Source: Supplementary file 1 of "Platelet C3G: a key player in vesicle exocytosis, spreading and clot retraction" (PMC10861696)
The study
The authors ask what C3G, an activator of the small GTPase Rap1, does in granule secretion, spreading and clot retraction of mouse platelets, and test its role in secretion in PC12 cells.

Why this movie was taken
The file has no descriptive caption or label. By file order it could be a platelet spreading movie, but those were made in transmitted light (DIC); the red fluorescence fits the PC12 movies better. These are TIRF recordings, which show only the part of the cell near the coverslip, of cells stimulated with 56 mM KCl to trigger granule exocytosis. The red signal is probably either NPY-td-Orange2 (cargo of dense-core vesicles) or VAMP2-pHmScarlet (a pH-sensitive reporter of vesicle docking and fusion); which one is unsure. The C3G condition (control, overexpressed, hyperactive mutant or silenced) is also unknown. Single panel. The methods give 0.3 s between frames for 30 s, but this file has 41 frames, so its timing is not certain. No scale is given.

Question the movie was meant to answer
How do the fluorescent vesicles near the cell surface behave over time after stimulation, and does this depend on C3G?

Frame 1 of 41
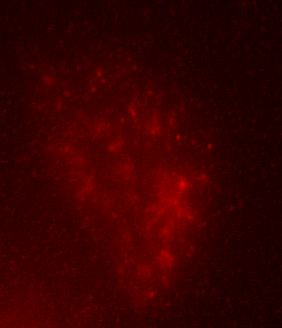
This is probably the underside of a PC12 cell, a neuroendocrine cell that stores transmitter and peptides in acidic dense-core vesicles. Vesicles travel to the plasma membrane, are held in the cortical actin and dock. VAMP2 on the vesicle then pairs with syntaxin and SNAP-25 on the membrane. High KCl depolarises the cell, voltage-gated calcium channels open, and calcium acting on synaptotagmin drives fusion. C3G could tune this through Rap1, perhaps by changing actin or docking, and the experiment asks whether it alters how vesicles arrive, stay and fuse.

At this moment the cell holds a sparse, uneven population of labelled vesicles against its lower membrane. Small, sharp puncta toward the cell's edges fit single vesicles close to the membrane, while larger, blurred patches may be clusters or compartments slightly deeper. A broad haze, strongest on one side of the footprint, could be VAMP2 already in the plasma membrane, or NPY cargo in deeper vesicles or Golgi; closer adhesion there would also brighten it. Both candidate labels sense pH. In insulin-secreting cells NPY-td-Orange2 often flashes as the fusion pore neutralises the lumen, then is lost on release (PMC4474633), and VAMP2-pHmScarlet brightens on docking, bursts at fusion, then fades as VAMP2 spreads in the membrane (PMC7930027). One frame cannot separate docked, moving and fusing vesicles, nor show whether KCl has already acted.

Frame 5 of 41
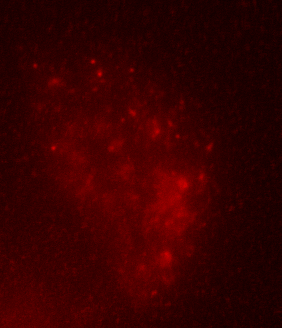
The small vesicles at the cell's edges turn over quickly, while the larger compartments stay almost fixed, so the peripheral vesicles look like the mobile pool. Near the upper margin one vesicle comes up faintly, sharpens and then stays within a small area. Another appears abruptly at the left margin late in the interval and is still there. A neighbouring vesicle already present also brightens and sharpens, whereas a few others dim in place.

A punctum that appears and then stays most simply fits a vesicle moving the last fraction of a micrometre into the evanescent field and being caught by cortical actin or docking proteins. With either candidate label, loss of lumen acidity through a fusion pore could also brighten it. Full fusion should then end in loss of signal, with a spreading halo if the label stays in the membrane, as VAMP2 does; I see no clear halo, so the dimming could be retreat from the membrane as readily as release. The stationary larger patches fit deeper clusters or endosome-like compartments.

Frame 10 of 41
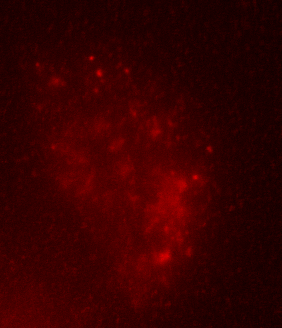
Peripheral vesicles are still being exchanged at the membrane, and two of them suggest that dimming need not mean release. A vesicle near the upper margin creeps outward, drops to a faint trace for two frames, then is back at full brightness at almost the same place. Probably one tethered vesicle left and re-entered the evanescent field, although a second vesicle using the same site is possible. A small vesicle at the left edge likewise dims and is bright again at frame 9. The upper vesicle's neighbour holds position throughout, as a docked vesicle would.

At the right edge, a punctum sharpens abruptly just inward of an earlier, fainter one and persists while dimming slightly. This could be final approach and capture, or a vesicle losing acidity through a fusion pore. The recently arrived left-margin vesicle loses about a third of its signal at frame 6 and then holds steady through 10, which fits a small retreat within the evanescent field better than emptying. None of these events shows a clear halo.

The lower large compartment, which I called nearly fixed, brightens and broadens into an irregular, lobed shape, perhaps by vesicles joining or leaving a cluster. The broad haze largely persists, giving no sign of a synchronous release.

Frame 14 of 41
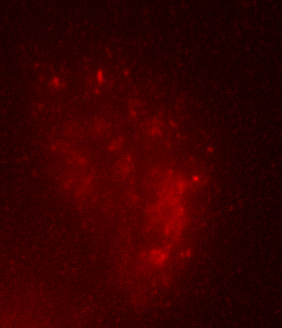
Vesicles at the cell margin keep exchanging individually, with no sign of a coordinated burst of fusion. The upper-margin vesicle that came back earlier drops to a faint trace within one frame and is then absent through frame 14. Release or a move deeper would both fit, and its earlier return, with no halo now, keeps retreat plausible.

Its neighbour, which had held position, stretches into a short rod at frame 14. Probably a second vesicle has come up beside it, or the vesicle shifted during the exposure; a tubular carrier is also possible.

The right-edge vesicle brightens at frame 11 and stays within a very small area, so its earlier slight dimming was not steady cargo loss. That fits a tethered or docked vesicle more simply than full fusion, though a VAMP2 vesicle with an open, non-collapsing pore could look similar.

Near the lower cluster, a second punctum appears beside an existing one at frame 13 and has dimmed by 14, as in a brief visit to the membrane. The cluster itself becomes more diffuse, perhaps as its vesicles rearrange.

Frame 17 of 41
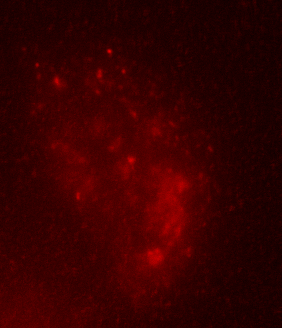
Vesicles are now being captured under the cell's interior as well as its margin, while one that seemed stably held leaves. The right-edge vesicle brightens by about a third as it broadens and shifts slightly outward at frame 15, drops to under a third at 16 and is only a faint trace at 17. A brief brightening followed by loss is what pore opening and release would give, but with the shift and no halo around it, untethering and retreat fit as well; its earlier stability did not mean it would stay.

At the upper margin a punctum sharpens at frame 15 where there had been only a trace, and persists. It lies several vesicle widths from the site emptied at frame 12, so it is probably a different vesicle rather than the lost one returning. An interior one likewise brightens and holds, while another near the left side strengthens over three frames, as in a slower approach.

The bright left-margin vesicle blurs, then sharpens again at 17 while others stay crisp, so it probably moved away from the membrane and back rather than emptying. The rod shortens and looks beaded, mildly favouring two neighbouring vesicles. The lower cluster becomes more compact.

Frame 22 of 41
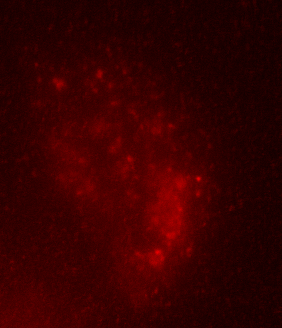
A vesicle comes back to the right-edge site that emptied at frame 16, while several vesicles on the opposite side fade. At frame 18 a bright punctum appears beside the haze within about a vesicle width of where the earlier one was lost, and holds almost the same place through 22, dimming briefly at 21; a fainter one strengthens next to it at 22. The same vesicle returning, or a second one captured at the same site, would both fit, though with either label a fall in lumen acidity would also brighten it suddenly.

The upper-margin vesicle caught at frame 15 stays bright through 19, then collapses to a trace at 20. The left-side interior vesicle sharpens at 18 but fades over several frames. The abrupt loss could be release, the slower one gradual retreat or cargo loss; the cell as a whole barely dims, so bleaching explains little. Neither leaves a clear halo. The left-margin vesicle reaches its sharpest and brightest at 18, then fades to a blur but persists, supporting movement in depth or a small cluster.

The haze brightens slightly, and along its lower edge separate puncta emerge by frame 20 and then partly merge into it, so part of the haze is probably crowded vesicles. One also sharpens on the lower cluster, consistent with a cluster exchanging members.

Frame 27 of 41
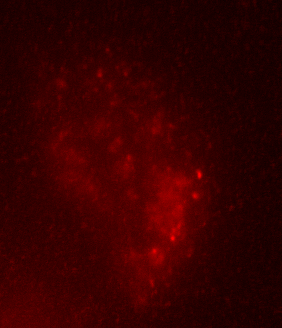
The haze-rich side is now the most active vesicle site, and its vesicles are gaining signal rather than losing it. The fainter of the two neighbours there strengthens by frame 25 as it edges inward, then stays bright, as in a final approach and capture. The other, at the site re-occupied at 18, holds until 24, creeps away from its partner, then elongates at 26 and by 27 has about doubled in signal, with its long axis turned. A second vesicle arriving beside it fits, as does a loosely tethered carrier moving; loss of lumen acidity through an opening pore could add brightness with either label but would not explain the displacement.

Small puncta separate from the haze's lower edge at 23 and 24, fade at 25, and one brightens abruptly at 26 and persists, supporting a crowded pool that feeds individual vesicles to the membrane. A vesicle on the lower cluster stays in place.

Across the cell, a dimmer vesicle appears at 23 at the upper-margin site vacated at 20 and is fading by 25, so that site too is used again. The left-margin vesicle stays a blur and, unlike before, does not recover by 27; retreat, dispersal or cargo loss remain possible. Again, I see no clear halo.

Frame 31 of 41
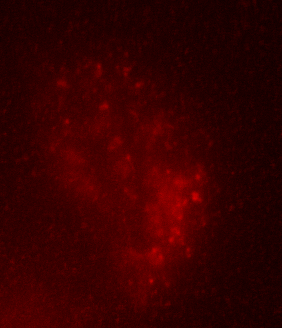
Vesicles on the haze-rich side begin to part ways, and new ones reach the membrane across the cell. The elongated vesicle beside the haze, which had doubled in signal by frame 27, loses over half of it by 28, leaving two faint spots along its long axis, and is barely detectable at 29. A small punctum is back almost at its site by 31. Brightening followed by abrupt loss makes this a fair fusion candidate, with a new arrival at the same site; but with no halo and two faint remnants, two vesicles separating and retreating fit too. Its neighbour stays bright to 29, then broadens and becomes lobed, probably as another vesicle comes up against it. The haze's lower edge and the lower cluster each resolve into several puncta, supporting crowded vesicles.

On the opposite side, a vesicle appears abruptly at 28 and creeps along the margin while dimming, so it is not firmly docked. An interior one strengthens from 29, an upper-margin one sharpens by 31, and another is captured at the cell's lower end and holds from 28. The left-margin vesicle remains a dim blur, so it has neither left nor come back close to the membrane.

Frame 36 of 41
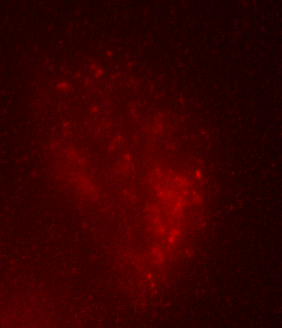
Vesicles at the haze-rich edge again part ways, and a brief brightening nearby is a reasonable but unproven fusion candidate. The punctum that had just returned there sharpens at frame 32 and stays bright through 36, as in capture at the membrane. Its lobed neighbour separates into smaller puncta by 34 and fades, supporting several vesicles pressed together rather than one large carrier.

Farther down that edge, a faint vesicle pair brightens through 34 and 35, then drops to a weak trace at 36. Loss of lumen acidity followed by release could do this with either label, but without a clear halo a short visit to the membrane fits too.

An interior vesicle creeps steadily toward the left margin, by about two vesicle widths, while becoming compact and dimmer, so it is moving along the membrane, probably on or within cortical actin, rather than firmly docked. The left-margin vesicle sharpens modestly again by 34, which favours movement in depth over emptying. At the upper margin, two sites fade over successive frames, while a vesicle appears by 35 close to the site used at 15-19 and 23-24, its third occupation. Exchange remains asynchronous, but some places are clearly used more than once.

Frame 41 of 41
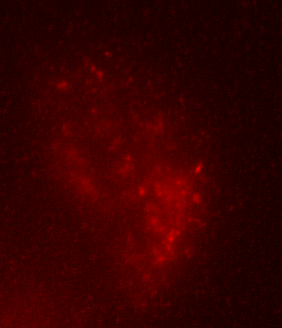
Vesicles keep being exchanged one by one to the end, and the cell still shows no coordinated release. The bright vesicle at the haze-rich edge shifts slightly outward at frame 37 and nearly doubles in signal by 38-39, then falls back as it stretches into a slanted rod at 41. A second vesicle coming alongside, closer approach or an opening pore could brighten it; the rod suggests two vesicles or movement on a loose tether, so it was not rigidly docked. Just below it, the small puncta left by the lobed neighbour gather into one brighter spot from 38, so its earlier fading was at least partly rearrangement or retreat rather than release.

Inward of the haze, a vesicle is faint at 40 and bright at 41, which fits arrival at the membrane or loss of lumen acidity. Two puncta at the cell's lower end fade by 38, and the vesicle creeping leftward dims into a blur by 41. The outermost upper-margin vesicle peaks at 39, then weakens.

Without a clear halo, a known label or a control cell, this recording shows vesicle turnover but cannot establish fusion rate or C3G's effect.

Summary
This is probably a PC12 cell, which holds secretory vesicles near its plasma membrane, where cortical actin and docking proteins can capture them. In other work, depolarisation by KCl admits calcium, which drives SNARE-mediated fusion. Here vesicles came and went one by one throughout, over about 12 s if frames are 0.3 s apart, though that interval is uncertain. Early on (frames 1-14), mainly marginal vesicles appeared, dimmed or returned, while larger compartments stayed in place but changed shape. At frames 15-17 a long-held right-edge vesicle brightened and was lost as others were captured, including under the interior; its site, beside the broad haze, was filled again at 18, emptied at 28 and filled once more by 31. Vesicles on the haze-rich side were most prominent from 23 to 31, and small puncta resolved from the haze and lower cluster, suggesting crowded vesicles. At frames 37-41 the vesicle at the re-used site brightened, then stretched into a rod. The haze rose by about a tenth to frame 23 and fell back, and total signal stayed nearly constant, so no coordinated release was visible.

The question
The movie answers the first part partly and the C3G part not at all. Vesicles near the membrane arrive, stay for a few to about ten frames or more, creep, retreat or dim independently. Three events brighten and then drop abruptly, as both labels would on pore opening and loss: the right-edge site at 15-16 and again at 26-28, and a pair farther down the haze edge at 34-36. All are unproven candidates. A halo of VAMP2 kept in the membrane and spreading over a few vesicle widths should have been detectable around the two right-edge losses, and was not; released NPY need not leave one. Both labels sense pH (PMC4474633, PMC7930027), so brightening could mean arrival, docking or loss of acidity. The moment of KCl addition is not marked, so turnover cannot be tied to stimulation. Four similar red movies from the study dim by about 17-32%, whereas this cell does not, but none is labelled and the imaging may differ. With cells of unknown condition, C3G's effect cannot be judged.

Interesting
Vesicles, or successive vesicles, return to nearly the same sites: an upper-margin site at frames 3-7 and 10-11, a second one at 15-19, 23-24 and 35-41, and the right-edge site at 8-15, 18-27 and 31-41. About half of the abrupt appearances in the movie fall on a site used before, far more than at random points nearby. These could be local tethers or docking hotspots. Recurrence is clear, vesicle identity is not. Test by labelling syntaxin or actin and tracking many cells.

From frames 23 to 31, captures are prominent beside the haze, just as the haze is brightest. This could reflect a local reserve of vesicles, or closer adhesion that makes them easier to see; a role for Rap1 is speculative. My confidence is low to moderate. Test with a membrane dye, an adhesion marker and a Rap1 activity sensor.

Some puncta stretch into rods or lobes (frames 14, 26-27, 41), and the lobed one splits and regathers (frames 31-38). Vesicles probably press together, but tubular carriers or motion during exposure are possible. My confidence is moderate for the lobed one and low for the rods. Test with faster super-resolution TIRF or correlative electron microscopy.

